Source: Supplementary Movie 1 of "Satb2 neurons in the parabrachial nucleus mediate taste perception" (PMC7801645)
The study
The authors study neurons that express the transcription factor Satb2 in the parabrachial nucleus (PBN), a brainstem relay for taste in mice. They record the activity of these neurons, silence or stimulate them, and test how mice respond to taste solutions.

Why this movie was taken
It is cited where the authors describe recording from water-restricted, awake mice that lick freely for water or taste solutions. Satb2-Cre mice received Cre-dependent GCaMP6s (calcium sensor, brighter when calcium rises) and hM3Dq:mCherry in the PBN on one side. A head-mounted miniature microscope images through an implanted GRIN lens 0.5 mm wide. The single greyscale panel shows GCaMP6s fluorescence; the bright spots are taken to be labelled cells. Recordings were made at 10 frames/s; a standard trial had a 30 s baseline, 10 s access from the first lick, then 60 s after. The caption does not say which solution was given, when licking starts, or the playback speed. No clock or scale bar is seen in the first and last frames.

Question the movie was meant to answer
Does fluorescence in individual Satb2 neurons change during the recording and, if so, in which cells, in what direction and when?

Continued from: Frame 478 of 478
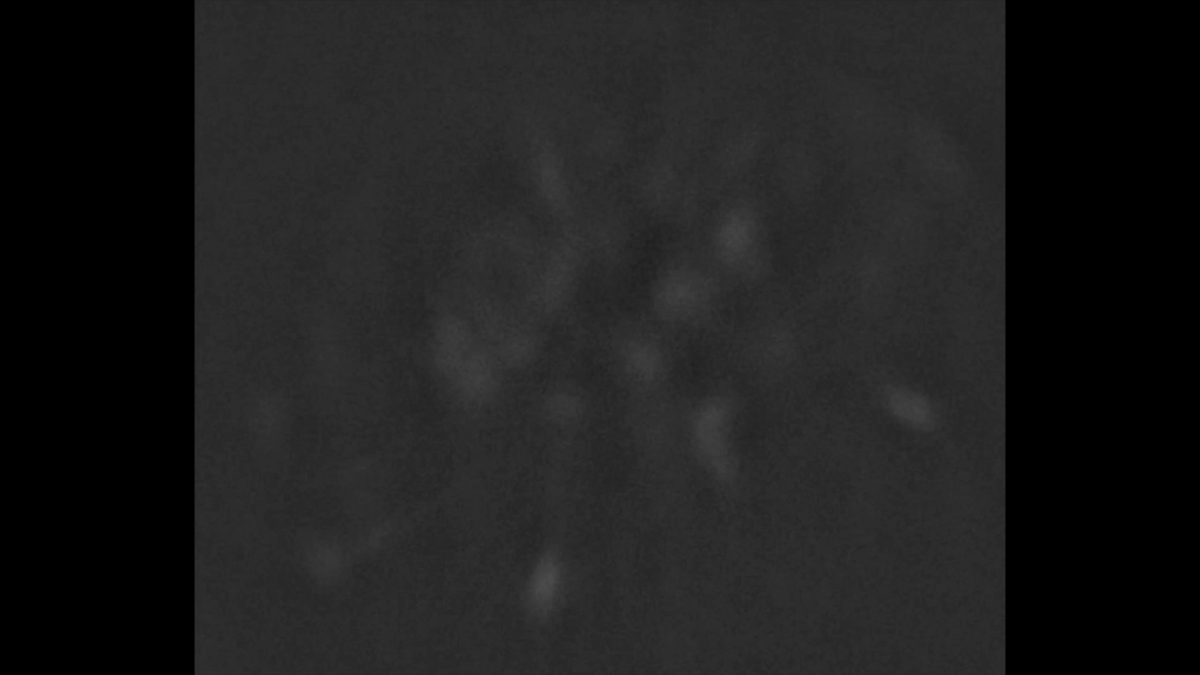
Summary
Satb2 neurons in the parabrachial nucleus form part of the taste relay to the forebrain. GCaMP6s reports their firing indirectly and with a lag, as calcium enters during spikes and is then cleared. Before access (frames 1–164) the cells were dim, with no convincing transient; the main changes were reversible tissue tilts. From about frame 166, as the sucrose label and first lick ticks faded in, several somata brightened within a few frames. More joined through frames 171–191 while the earliest responders faded. Dense licking accompanied a broad peak at about frames 185–220, then a slow, uneven decline that steepened as licking broke up and stopped (frames 306–327). A few early responders rebounded briefly just after the bout (about frames 328–345). Signals were close to or slightly below their starting level by frames 470–478.

Playback speed is not given. If the bout lasted the standard 10 s, the movie runs at about 15 frames per second of trial, with roughly 10 s shown on each side. The tick spacing, about 1.8 frames per lick, would then be about 120 ms, close to the 116 ms interlick interval of C57BL/6J mice (PMC3364982). However, no repeated or blended frames are found; if every frame was recorded at 10 per second, the bout would last about 15 s. Times in seconds are therefore provisional.

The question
Yes: fluorescence changes in individual cells, upward and around sucrose licking. The first leader (the soma below and to one side of the centre) starts at about frame 166, with the outer clustered cell, the elongated upper soma and the upper soma beside the centre close behind (half-risen by frames 169–171). The cell below the centre, the bottom soma and the lateral soma on the clustered side follow (half-risen by 174–176), then the inner clustered, far lateral, central and slender somata (178–186). The inner clustered cell is distorted by tilt, but its rise is far larger than its baseline fluctuation, so it responds too. Two faint somata near the first leader peak early, dip, and rise again at about frames 205–254. Most cells decline before and after the end of licking.

The movie answers direction and order well, but it is one trial without a water control. It cannot show that the responses are specific to sweetness. The display also subtracts background, so dark gaps beside bright cells are not evidence of inhibited neurons, and it clips the bottom soma at frames 186–237, so absolute amplitudes are unsafe.

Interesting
1. Early responders fade while later ones climb (frames 173–220). This could reflect onset-coding and sustained cells, or different input strengths; early contact with fluid or touch could add to the first peak. I am confident of the order, less of its cause. Motion-corrected traces over repeated sucrose and water trials would show whether each cell keeps its timing.

2. Calcium declines before licking ends (from about frame 220), while two faint cells rise, suggesting cell-specific adaptation and late recruitment rather than a simple lick count. I am moderately confident; bleaching or focal drift could add to the shared decline but would not make cells rise. Lick-aligned traces during longer access, with a calcium-independent reference signal, would separate these.

3. The first leader and the elongated soma rebound just after the last ticks (frames 328–340) while other cells decay; the outer clustered cell and a faint central soma follow weakly. In the first leader the signal above rest grows by about half, and it appears at matching tissue positions, so tilt is unlikely. It may be an offset response, release from inhibition or an unseen mouth event. I am fairly confident of the rise in this trial, but not that it repeats. Repeated trials with the end of access and tongue movements recorded would test this.

